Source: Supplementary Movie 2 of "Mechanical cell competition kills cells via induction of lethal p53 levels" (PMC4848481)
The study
The authors mix two populations of MDCK cells (a canine kidney epithelial line), wild-type cells and cells silenced for the polarity gene scribble (scribKD), and ask how the two populations affect each other in shared culture.

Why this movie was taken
It is a time-lapse of a co-culture (cell competition assay) on a flat culture surface, single panel. Wild-type cells are unlabelled and seen only in the grey transmitted-light image. scribKD cells carry GFP (green); the methods describe a nuclear GFP marker, so green marks cell identity and position, not signalling activity. Silencing is induced with tetracycline. Such assays are usually plated at about 1 scribKD to 10 wild-type cells and imaged with a 10x air objective. The printed clock runs from 0 to 80 hours over 21 frames, so about 4 h apart if evenly spaced. No scale bar is visible in the frames supplied. A white arrow labelled 'surrounded' and a black arrow labelled 'contact' mark two scribKD groups according to their position relative to wild-type cells.

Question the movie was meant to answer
What happens over time to scribKD cells growing with wild-type cells, and does it depend on how they are positioned relative to them?

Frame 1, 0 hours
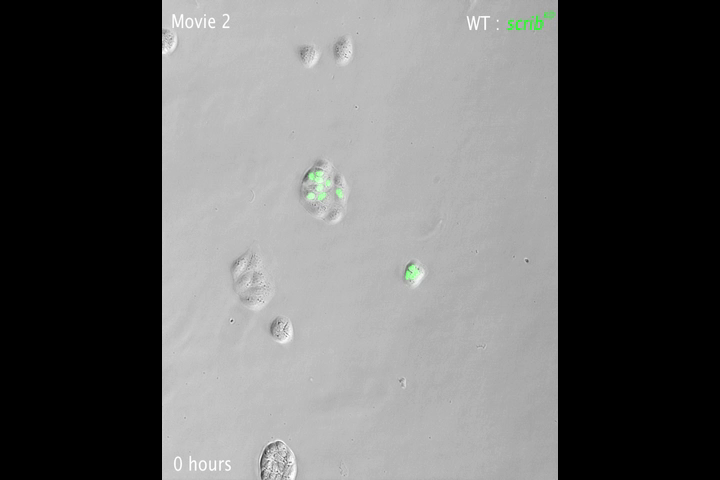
MDCK cells are kidney epithelial cells that divide on a flat surface, spread, and bind one another through E-cadherin junctions until their islands merge into a packed monolayer. Scribble is a scaffold protein at the basolateral side that helps set apical-basal polarity. In other work, scribble-deficient cells can survive among their own kind but are eliminated when wild-type cells surround them, which is cell competition; in MDCK cells this has been linked to sensitivity to crowding. The experiment asks whether wild-type neighbours change the fate of scribKD cells, and whether touching them on one side differs from being enclosed.

At the start the culture is far from confluent, so most cells still have free substrate to spread and divide into. One island is already mixed: about eight GFP-marked scribKD nuclei cluster together, with unlabelled, presumably wild-type, cells at both ends and along one flank, so enclosure looks partial. A second, compact scribKD group, with only a few crowded nuclei, sits alone without visible wild-type contact. The remaining islands are unlabelled and range from rounded, single-looking cells to small cohesive colonies. The two scribKD groups therefore begin in different neighbourhoods, and no competition can be judged yet. Growth of the wild-type islands will probably determine when each group is contacted or enclosed.

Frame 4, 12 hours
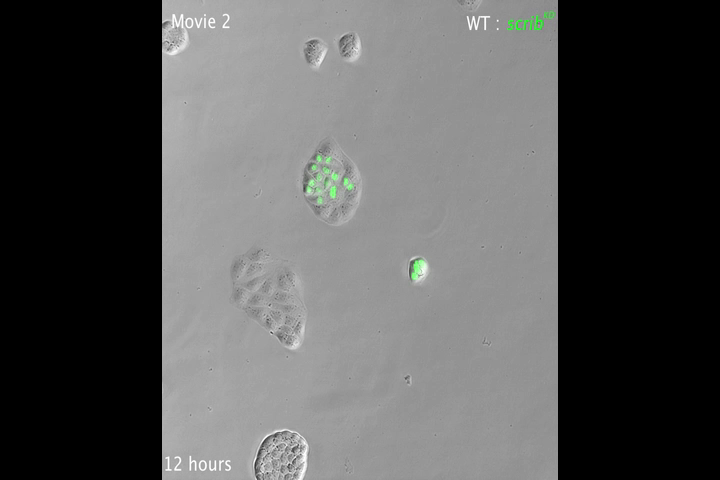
Both genotypes are in a growth phase, and wild-type contact has not yet stopped scribKD cells from proliferating. In the mixed island, GFP-marked nuclei rise from about eight to roughly 13 or 14, most of the gain coming after 8 hours, which implies divisions that the 4 h sampling misses. Many nuclei are now smaller, as expected of recent daughters or tighter packing. Unlabelled cells have spread at both ends and along one flank, but scribKD cells still reach the free edge opposite, so enclosure remains incomplete. The lone scribKD group stays compact and domed, with overlapping nuclei that prevent a reliable count.

Between 4 and 8 hours two unlabelled islands meet and merge, then flatten into one sheet, probably through new E-cadherin junctions and spreading. Internal boundaries now show that several islands I described as rounded, single-looking cells are tight clusters. No scribKD loss is evident, so contact alone has not caused rapid elimination here.

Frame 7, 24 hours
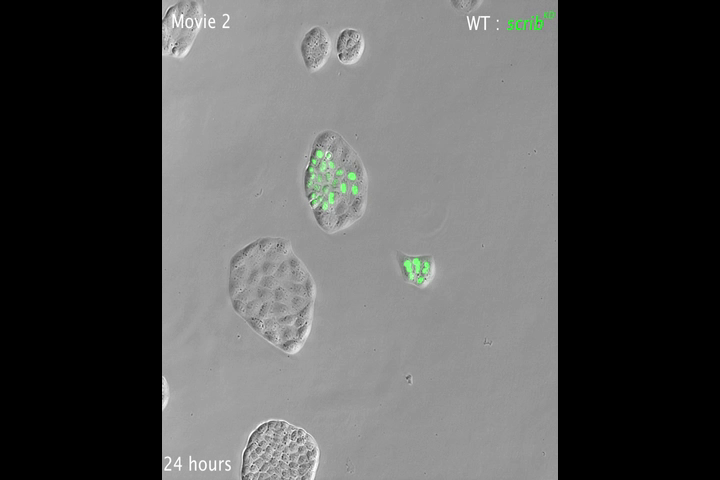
Both genotypes are still expanding, so contact with wild-type cells has not yet cost the scribKD population. In the mixed island, GFP-marked nuclei rise from about 14 to roughly 20 or more, mostly after 20 hours, suggesting a burst of divisions. The increase is concentrated toward the free edge, where nuclei become small and crowded, while a few toward the wild-type flank stay larger and brighter. This is a local density difference, probably from recent divisions and limited spreading. Refractile, rounded cells appear at 20 and 24 hours; they could be in mitosis or extruding, and the rising count argues against net loss.

The lone scribKD group flattens after 16 hours and puts out pointed protrusions, so about eight or nine nuclei can now be told apart. It can therefore adhere and spread without wild-type neighbours. In the large unlabelled island, a rounded pair at 16 hours probably marks a division at its margin, and the sheet then fills in and smooths its edge. The islands remain separate.

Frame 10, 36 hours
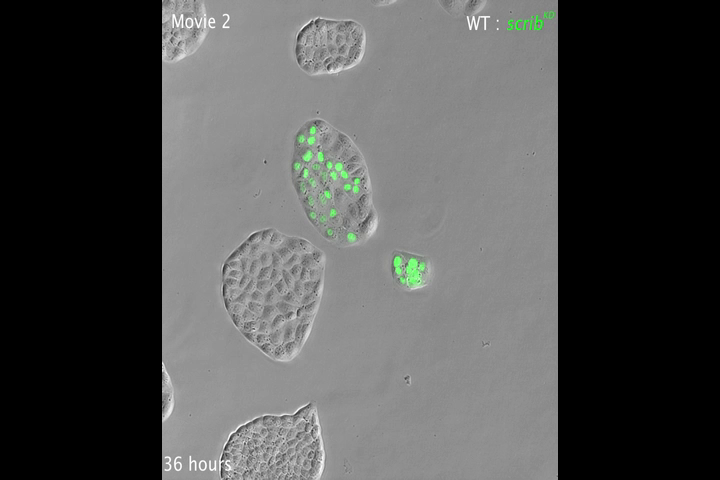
Cell division and spreading still dominate in both genotypes, and the scribKD cells facing wild-type neighbours are themselves dividing. The few large scribKD nuclei near the wild-type flank give way to a larger group of smaller ones by 36 hours. At 32 hours the GFP there blurs, consistent with nuclear envelope breakdown in mitosis. The mixed island now holds about 26 scribKD nuclei, and those along the free edge have spaced out and reached both ends. Enclosure has therefore decreased: wild-type cells now lie mainly along one flank, where some look narrow, probably from recent division and local packing.

In the large wild-type island, bright rounded pairs at 28 and 32 hours precede a sheet of many smaller cells, so cell number is outpacing area, which grows by roughly a third. The two upper islands join by 32 hours and smooth into one. The lone scribKD group hardly widens after 28 hours, but its total nuclear GFP area rises by about 60% from 24 to 36 hours, so it is probably dividing while overlapping nuclei hide the count. The wild-type and mixed islands are close but still separate.

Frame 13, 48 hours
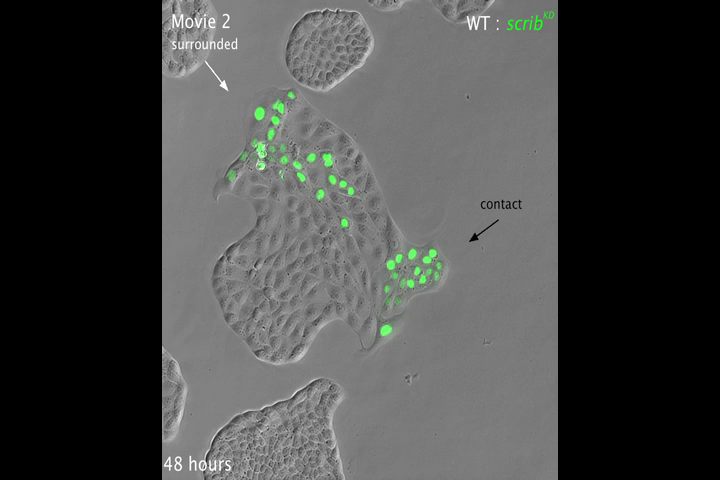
Wild-type cells migrate toward scribKD cells once the islands touch, and the scribKD cells are displaced ahead of them. Contact begins by 40 hours. By 44 hours the islands have fused, and wild-type cells have advanced about four to five nuclear widths into the half that scribKD cells held, and still farther by 48 hours. The same wild-type island's far edges move less than one nuclear width per interval, and wild-type cells near the junction look elongated. This favours directed movement over general expansion. In other work, wild-type MDCK cells move toward scribble-knockdown cells and compress them (PMC13382627). The scribKD cells end in a narrower band, with a few strung out among wild-type cells.

The mixed group stays near 26 nuclei. Rounded, refractile GFP-positive cells persist at its crowded edge at 44 and 48 hours, with a small fragment-like signal nearby; this suggests early death or extrusion, though mitosis remains possible. Despite the "surrounded" label, the group still has free edge.

Wild-type cells of the fused sheet reach one side of the "contact" group by 44 hours. It spreads from about 14 resolvable nuclei at 40 hours to about 16, without visible loss. A large scribKD cell at the mixed island's end appears to join it as a tip cell.

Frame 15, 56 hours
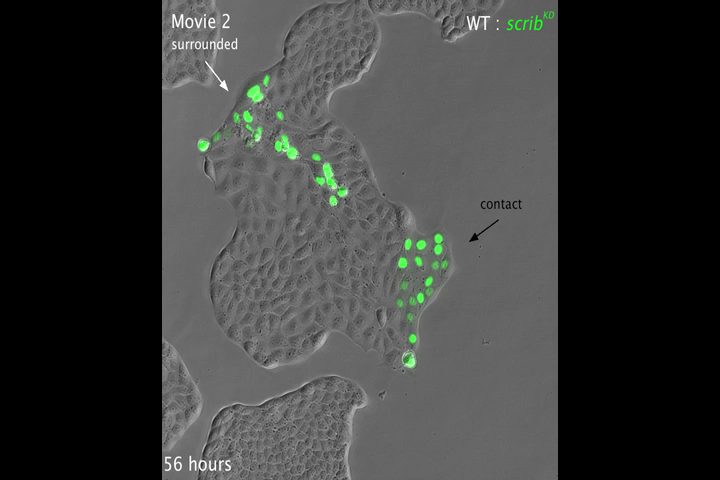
Wild-type cells are now confining the mixed scribKD group from a second side. The island above touches it by 52 hours and is fused by 56, leaving only a short free margin beneath the "surrounded" arrow. ScribKD cells that were strung out at 48 hours, including one deep among wild-type cells, pull into tight, overlapping clumps while wild-type cells beside them stay flat and spread. More scribKD cells round up and turn refractile within these clumps, and debris appears nearby. Persistent rounding in crowded spots suggests compaction leading to extrusion or death; in other work, p38 MAPK acts upstream of p53 when scribKD MDCK cells are killed by mechanical competition (PMC13382627). Overlap keeps the count near 24 to 26 and total nuclear GFP area is steady, so net loss is not established.

The one-sided "contact" group stays flat and well spaced as the wild-type front advances and the group shifts outward. It remains near 17 nuclei, which spread over a wider area, so one-sided contact here goes with displacement more than packing. Its large cell at the tip rounds up by 56 hours, either to divide or detach.

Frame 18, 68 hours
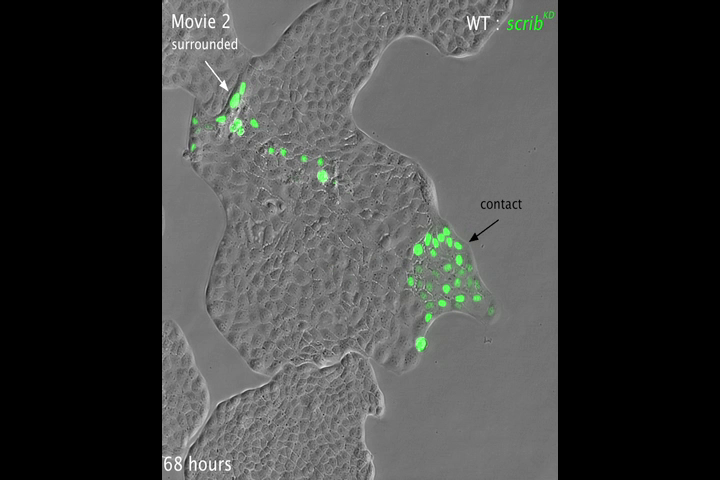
ScribKD cells hemmed in by wild-type cells are now being lost, while those touched on one side proliferate. The mixed group falls from about 24–26 nuclei to roughly 13–15, and its total nuclear GFP area nearly halves, so overlap does not explain the drop. Loss is clearest at its inner end, where a clump of about seven cells dwindles stepwise to one large rounded cell and a fragment. ScribKD cells there turn refractile, their nuclei shrink or break up, and wild-type cells close over the granular debris. This supports death with extrusion, probably driven by compaction and p53, though neither p53 nor caspase is reported here. A third wild-type island joins between 56 and 64 hours, pinching the cells beneath the arrow into a narrow seam; only a short free margin remains.

The "contact" group rises from about 17 to nearly 30 nuclei and spreads into open substrate, so its earlier plateau was temporary and touching wild-type cells is not sufficient for elimination. Its tip cell is rounded in every frame, which argues against an ordinary mitosis.

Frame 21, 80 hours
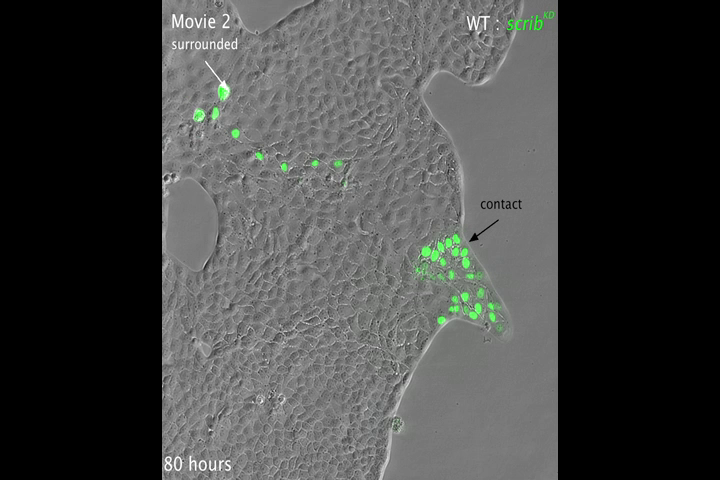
Wild-type cells now enclose the mixed scribKD group within the field, and its loss continues. Neighbouring wild-type sheets join by 72 hours and close its last free margin, while the group falls from about 13–15 nuclei to about eight, mostly before 76 hours; one or two may have left the field. The big rounded cell at the inner end is gone by 72 hours, leaving debris. The survivors form a sparse string between spread wild-type cells, and two near the arrow are rounded and refractile, probably dying or extruding.

The "contact" group survives at roughly 27–30 nuclei but no longer gains cells, and probably now loses a few. A small GFP-positive cell at its free edge turns refractile at 72 hours, with a dark body left there afterwards, and a nucleus at the wild-type interface turns granular by 80 hours. Its rounded tip cell detaches by 76 hours; a granular, dim body beside the sheet at 80 hours is probably its remains, favouring detachment over mitosis.

The densely packed lower wild-type sheet, now fused with the rest, also shows debris and two rounded, refractile GFP-negative cells by 80 hours, so isolated extrusion or death probably occurs in wild-type cells too. Enclosure still predicts loss better than contact, consistent with crowding-driven competition, although compaction and p53 were not measured here.

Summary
MDCK islands grow by division and spreading until they merge. Scribble, a basolateral polarity scaffold, is depleted in the GFP-marked cells, and neighbours influence their fate. Until about 36 hours both genotypes expand: the mixed island's scribKD nuclei rise from about 8 to 26 despite partial wild-type contact from the start. At 40–48 hours the large wild-type island fuses with the mixed island and its cells migrate toward the scribKD cells, which are displaced; wild-type cells of the fused sheet also reach the lone scribKD group. By 56 hours wild-type cells confine the mixed group from a second side, and scribKD cells cluster, round up and turn refractile. Its nuclei fall to about 13–15 by 68 hours and eight by 80, with debris left among largely intact wild-type cells; one or two may have left the field. The "contact" group, with free substrate ahead, grows from about 16 nuclei at 48 hours to nearly 30 by 68, then plateaus. In other work, wild-type cells compress scribKD cells and kill them, with p38 acting upstream of p53 (PMC13382627), a probable cause of death that this movie does not report.

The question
The movie partly answers the question. ScribKD cells can grow beside wild-type cells, but most are lost once wild-type cells hem them in. The 48, 56 and 80 hour frames show this best: the mixed group drops from about 26 nuclei to eight, while the one-sided group rises from about 16 to 27–30. Loss began before the last free margin closed, so local enclosure may matter more than enclosure of the whole group. One group per condition and unequal contact time limit the inference. This movie has no scribKD-only culture, but in a companion movie from the same study (Movie 1) marked scribKD cells kept increasing among unlabelled scribKD cells while those among wild-type cells fell. Position predicts fate here, but the movie does not prove why, and late refractile or granular cells suggest the contact group is also beginning to lose a few.

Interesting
First, scribKD cells strung out at 48 hours gather into tight clumps by 56, before most loss, while adjacent wild-type cells stay spread. Wild-type pushing or scribKD contraction could cause this. I am confident of the clumping but not its cause. In a companion ROCK-inhibitor movie (Movie 12), large scribKD groups persist at 92 hours though enclosed and packed, so clumping need not mean rapid elimination. Traction-force imaging, laser cuts, and ROCK inhibition in one genotype at a time, with p53 and caspase reporters, could separate these.

Second, the large wild-type island advances four to five nuclear widths toward scribKD cells between 40 and 44 hours while its far edges barely move. Directed migration therefore fits better than general growth pressure; confidence is fairly high for that front and moderate for the later front behind the contact group. Companion movies show similar migration after wild-type and scribKD cells meet (Movie 4) but not in same-genotype pairs (Movie 5). Tracking cells while blocking division would test how much growth contributes.

Third, the lower wild-type island is densely packed without mass loss, showing only a few refractile GFP-negative cells by 80 hours, whereas the small scribKD group begins crowded yet survives. The density each genotype tolerates may matter more than density itself. In a companion movie of confined cultures without wild-type cells (Movie 3), scribKD nuclei decline by about a quarter while uninduced cells reach about twice their density. Crowding may therefore suffice to remove scribKD cells, with wild-type cells supplying it here. Confidence is moderate; compressing pure cultures of each genotype to matched densities would test this.

